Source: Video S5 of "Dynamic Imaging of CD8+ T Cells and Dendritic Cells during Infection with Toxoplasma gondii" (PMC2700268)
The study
The authors use 2-photon microscopy of explanted mouse lymph nodes, kept at 37°C in perfused oxygenated medium, to follow parasite-specific CD8+ T cells and dendritic cells (DCs) during infection with the parasite Toxoplasma gondii.

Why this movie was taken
It belongs to the analysis of T cell-DC contacts at different times after infection. CD11c-YFP mice (YFP in DCs) received GFP-expressing OT1 CD8+ T cells, which recognise an ovalbumin peptide, and were then infected intraperitoneally with Pru-OVA, a T. gondii strain secreting ovalbumin. The mesenteric lymph node is filmed about 36 h after infection. T cells are green; the yellow-orange cells should be the DCs (the caption gives no colour key). Single panel, 3D view of a 30 µm stack. The printed clock runs from 0 to 15 min over 21 frames, about 45 s apart. No scale bar; parasites are not labelled as visible here.

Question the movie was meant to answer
How do the T cells and DCs move and behave relative to one another over the imaging period?

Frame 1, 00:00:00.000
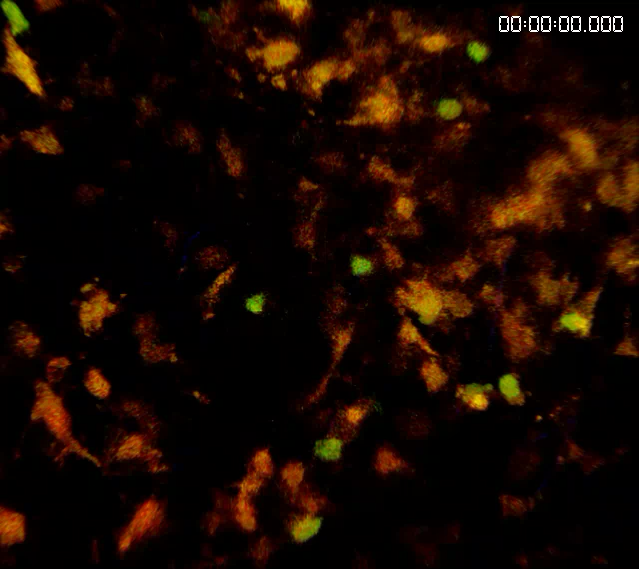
In this infected mesenteric lymph node, OVA-specific CD8+ T cells are searching, or have already engaged, a network of dendritic cells. The YFP-bearing DCs are large and irregular, some drawn out into processes, and crowd together in one part of the field while thinning elsewhere. The far fewer GFP+ OT1 cells are small and compact.

In resting nodes, naive T cells crawl quickly along stromal and DC surfaces, touching many DCs briefly. When an OT1 receptor recognises the OVA peptide on MHC class I, calcium signalling and integrin adhesion typically slow or stop the cell, giving it time to be activated. Pru-OVA supplies that antigen, so contact duration over the next 15 minutes should help show whether T cells are scanning or holding on at 36 h.

Several T cells now lie against DCs, including one at a DC's tapered base and another pressed onto a DC beside a neighbouring T cell, while others sit in DC-poor space with no labelled partner. Most are rounded rather than stretched, which probably suits slow or arrested cells, but one time point cannot show speed. Some apparent contacts may be cells overlapping at different depths in the 30 µm stack, and which DCs present antigen is unknown.

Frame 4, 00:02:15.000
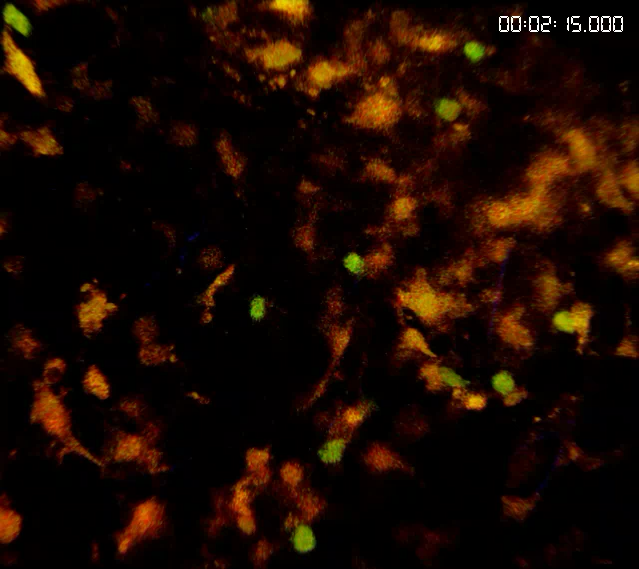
Most OT1 cells are staying put, which favours holding over fast scanning: over 2 min 15 s they shift by less than about one cell diameter, whereas freely searching naive T cells in other nodes typically cross several. The pair noted earlier holds. The T cell at the tapered DC stays attached while that DC reshapes around the contact, its upper process shortening and a lower one appearing, and the rounded T cell beside its DC also remains.

The exception is the neighbouring T cell. It stretches off its bright DC, narrows into two linked lobes, then gathers against the next DC, with its rear still near the first. This looks like amoeboid crawling, probably driven by actin at the front and myosin contraction behind, so not every contact is locked. Elsewhere, a DC reaches toward the central T cell and now abuts it, so DCs may help make contacts. The T cell without a labelled partner also barely travels, so slowness alone does not prove current DC engagement.

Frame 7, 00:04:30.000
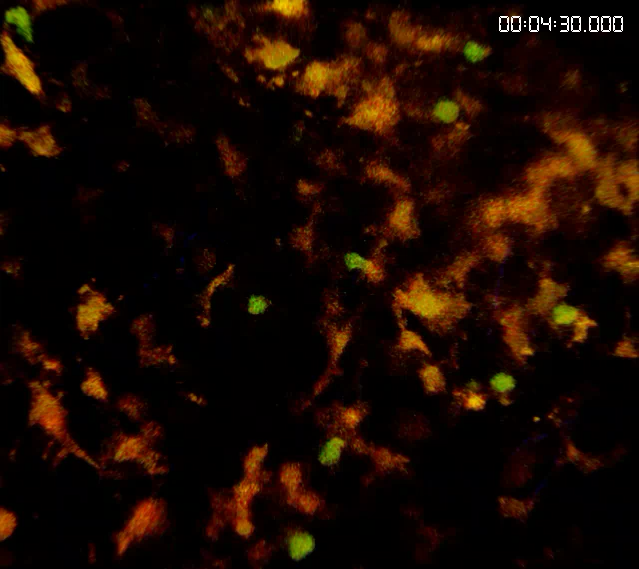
Most OT1 cells remain nearly in place for another 2 min 15 s, yet they and their DCs keep remodelling, so holding here is not the same as being frozen. The central T cell stretches a lobe onto the DC it abuts, widening the contact; this is probably actin-driven spreading, though whether its receptor is engaged cannot be seen. The T cell at the tapered DC stays attached as that DC bends and pulls in its lower process. On its other side a second DC now abuts it, so one T cell may be sampling two DCs.

The crawling T cell reverses. At 3:00 it spans the two DCs, by 3:45 it has let go of the second and drawn back over its first, bright DC, and by 4:30 only a faint remnant is left beside that DC. It most likely moved deeper or out of the stack rather than dying, so its visit to the second DC was a probe of a minute or two. Contacts also loosen from the DC side: the rounded neighbour's partner shrinks to a small patch beneath it, and the lowest T cell now has a gap where a DC touched it. The unpartnered T cell merely rounds up, still stationary.

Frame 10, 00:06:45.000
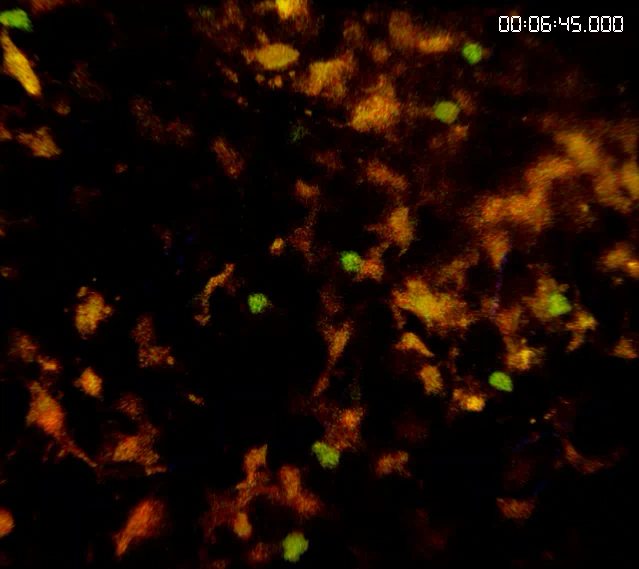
The OT1 cells still go nowhere far, but their contacts are being renegotiated, so slow movement here does not mean fixed partners. The clearest case is the T cell wedged between two DCs. Over 2 min 15 s it shifts step by step, by less than its own diameter, off the tapered DC until a gap opens, and now overlies the second DC. It probably pulled itself across by renewing adhesions on one side while releasing the other, though depth overlap could exaggerate the new contact.

The central T cell withdraws its lobe and rounds up while keeping its DC, so the spreading noted earlier was a brief probe rather than a steadily widening contact. The rounded neighbour loses the last patch of DC beneath it, becomes angular and barely travels, again showing slowness without a visible partner. Beside the bright DC, the crawler's remnant has vanished, consistent with its leaving the stack.

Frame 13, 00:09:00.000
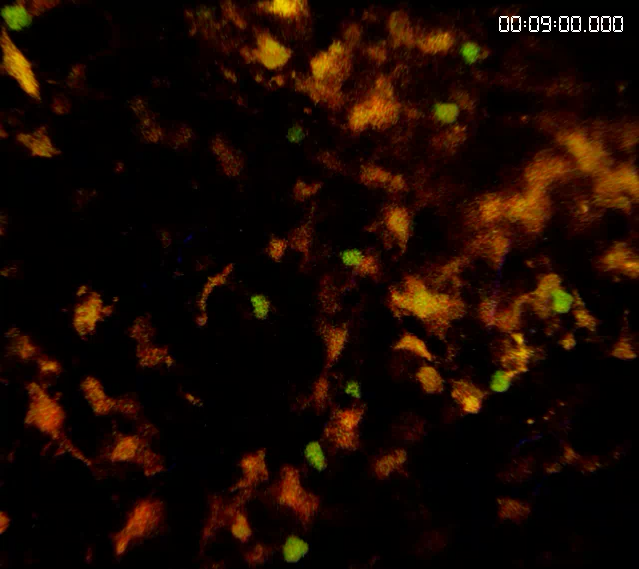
The T cells still stay close to home, but their contacts now turn over from both sides, with DCs doing much of the reaching. The bright DC in the crowded region sends a thin process down over successive frames until it meets a nearly stationary OT1 cell that had stood clear of it. Such probing, probably actin-driven, would let a DC present antigen without the T cell travelling.

The opposite happens at another DC: its T cell elongates and edges away by about half its diameter, mostly in the last 45 s, as that DC becomes more compact and a gap opens. Just above this DC, a barely detectable T cell brightens steadily, probably moving up or down into the stack. A second faint T cell also sharpens, so slight tissue drift in depth could contribute.

The central T cell keeps its DC, and the one overlying its second DC stays there while that DC shows a long, curved arm. Stable and changing contacts therefore coexist.

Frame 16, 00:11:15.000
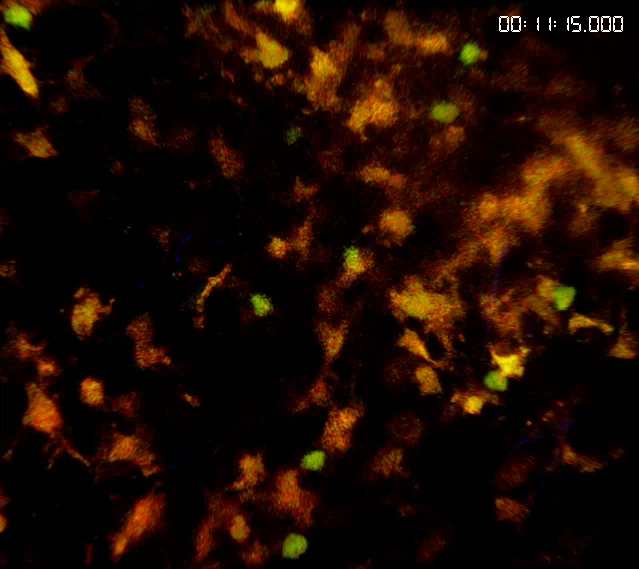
The OT1 cells still hold their ground, and one DC turns a thin touch into a broad contact. The DC that reached down to a nearly stationary T cell gathers its loose, branched body into a compact star pressed against it. Its YFP brightens from 9:45, by much more than the slight brightening of the whole field at 10:30 and 11:15, probably because cytoplasm is concentrated there, although a shift in depth could add to it. The same T cell is briefly held from below too: the bright DC that the crawler had visited sends up a short process that meets it at 9:45 and 10:30 and has loosened by 11:15. The T cell barely moves, so the DCs do most of the work and may show it two antigen-presenting surfaces at once. Whether a synapse has formed cannot be seen.

The central T cell also overlaps its DC more as the DC shifts beneath it. The T cell that had edged off its DC drifts a little farther by 9:45, then turns back and narrows the gap by 11:15. The T cell on the curved-arm DC stays at that DC's edge while the arm loses definition; a second DC lies close below at 10:30, then stretches away, leaving a gap.

The faint T cell that had brightened shrinks by 9:45 and is gone by 10:30, probably out of the stack, though slight drift could contribute.

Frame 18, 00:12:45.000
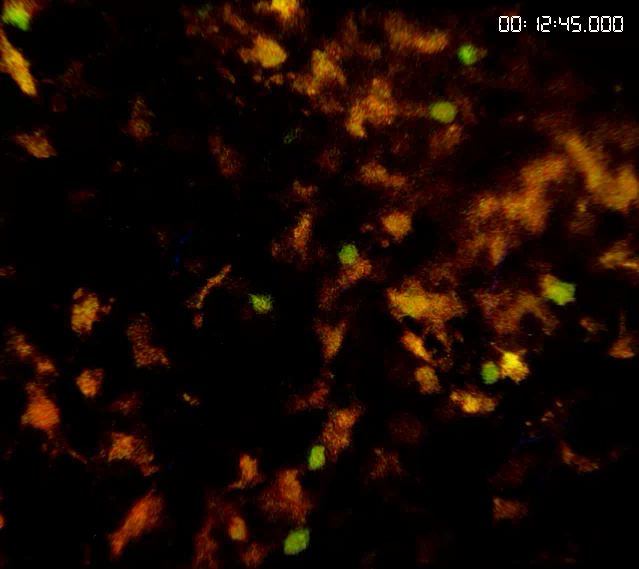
The OT1 cells still stay local, but the broad contact described at 11:15 is already shrinking. The T cell and the bright DC remain pressed together at 12:00, while the DC draws in its arms. By 12:45 the T cell is smaller and more oval, has edged away by less than its diameter, and a cleft marks much of the border, although a dim YFP-positive edge still reaches the T cell, so release is under way rather than complete. DC contraction and loss of T cell adhesion probably both contribute. A wide touch therefore need not tighten into a lasting hold.

The opposite happens to the T cell that had edged off its DC: it moves the last short distance back while the DC's lower edge extends beside it, and by 12:45 the two lie close together again.

Nearby, the T cell at the edge of the curved-arm DC shifts back onto it and becomes angular, its overlap increasing, while the second DC that had left it dwindles to a faint patch, by retracting or leaving the stack. The central T cell rounds up as overlap with its DC falls, yet they still abut. The lowest T cell extends a thin protrusion at 12:00 and withdraws it by 12:45, so its cortex remains active even without net travel.

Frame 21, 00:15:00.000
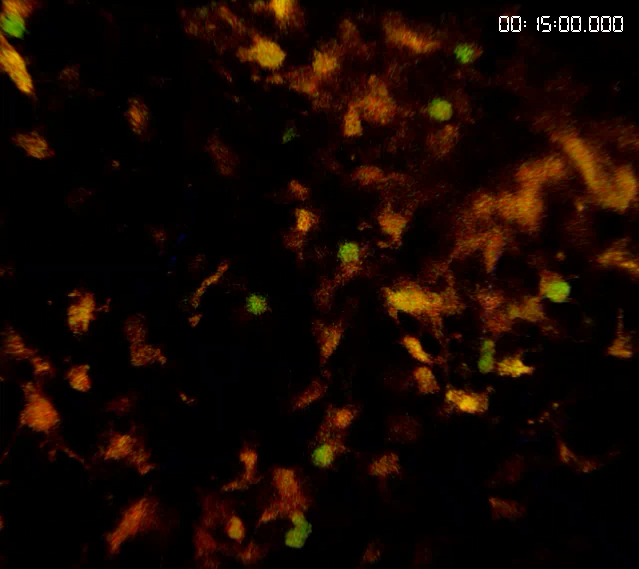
The OT1 cells finish the 15 minutes still confined, but still probing. The T cell that was being released by the bright DC parts from it clearly by 13:30, yet it does not crawl off. It elongates, stretching by less than its own length toward the DC mass above, and by 15:00 is narrow and two-lobed. The bright DC flattens and by 15:00 nearly meets the T cell's lower end again, so this release may be only a pause in repeated touching. The T cell dims from 13:30, before the whole field dims at 15:00, which suggests it is partly moving deeper.

The T cell that had edged off its DC and come back is against it again by 13:30 and overlaps its lower end at 15:00, so a T cell can renew contact with a former partner within a few minutes. The lowest T cell, oval at 13:30 and rounder at 14:15, pushes a lobe up to the DC above it within the last 45 s, apparently making contact, probably by actin-driven protrusion. The central and curved-arm pairs hold, the latter's T cell rounding up again.

Overall, local confinement with changing contacts fits antigen-driven slowing at 36 h. However, the unpartnered T cell also stays put, so this movie alone cannot tie slowness to antigen recognition.

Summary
CD8+ T cells find antigen by crawling over DCs; in other studies, recognition slows them through calcium signalling and integrin adhesion. Here most OT1 cells stay within roughly one to two cell diameters for 15 minutes, and part of that displacement is leftward tissue drift of about half a cell diameter shared by many DCs. Within this confinement, contacts keep changing. One neighbouring T cell crawls from its DC to the next by 2:15, draws back over the first by 3:45 and fades by 4:30, probably out of the stack. The T cell on the tapered DC shifts to a second DC between 4:30 and 9:00, then keeps that partner. The central T cell spreads a lobe onto its DC at 4:30, withdraws it, and still abuts that DC at 15:00. DCs also act. The rounded T cell has lost its first partner by 6:45; a different DC sends a process to it by 9:00, contracts into a broad contact at 11:15, and is clearly apart from it by 13:30. At 9:45 and 10:30 a third DC touches the same T cell from below. Another T cell leaves its DC by 9:00 and is back against it by 13:30.

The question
The movie answers this partly. T cells move little relative to DCs but keep changing shape and contact area, while DCs extend, bend and contract around them. Some pairs last, such as the central pair from 4:30 to 15:00. Others are made and lost within minutes, as between 9:00 and 13:30, or re-form. In the study's day 3 recording T cells visibly change places instead: over 2 min 15 s, the area they occupy overlaps itself by only about 15%, against nearly 70% here, though GFP is dimmer there. Slow T cells with both stable and changing contacts would fit antigen-driven slowing at 36 h. In a virus infection, how far specific T cells slow depended on antigen level (PMC6743022). The cause is not shown here: there is no antigen-free or uninfected comparison in this movie, no activation reporter, and no visible parasite. Overlap within the 30 µm stack also makes some contacts uncertain, and 15 minutes cannot give full contact durations.

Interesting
First, one T cell stays in place in DC-poor space from 0 to 15:00. It could be held by an unlabelled antigen-presenting cell, already activated, or slowed by the tissue; its immobility is clear, the cause is not. Labelling macrophages and stroma, with a calcium reporter and non-specific T cells alongside, would separate these.

Second, a T cell can return to a former partner. The one that edged off its DC by 9:00 was farthest away at 9:45 and lay against the same DC again from about 12:45 to 15:00. The lowest T cell also reaches a DC again at 15:00, but whether it is the same partner is less sure. This could let signals add up over repeated touches. Longer 3D tracking with NFAT imaging, with and without MHC class I blockade, would test it.

Third, the DC that reached the rounded T cell contracted, brightened beyond the slight brightening of the whole field, and pulled back between 9:00 and 15:00. The T cell may trigger this, or DCs may do it anyway; one event cannot tell. Compare touched and untouched DCs, using actin reporters.

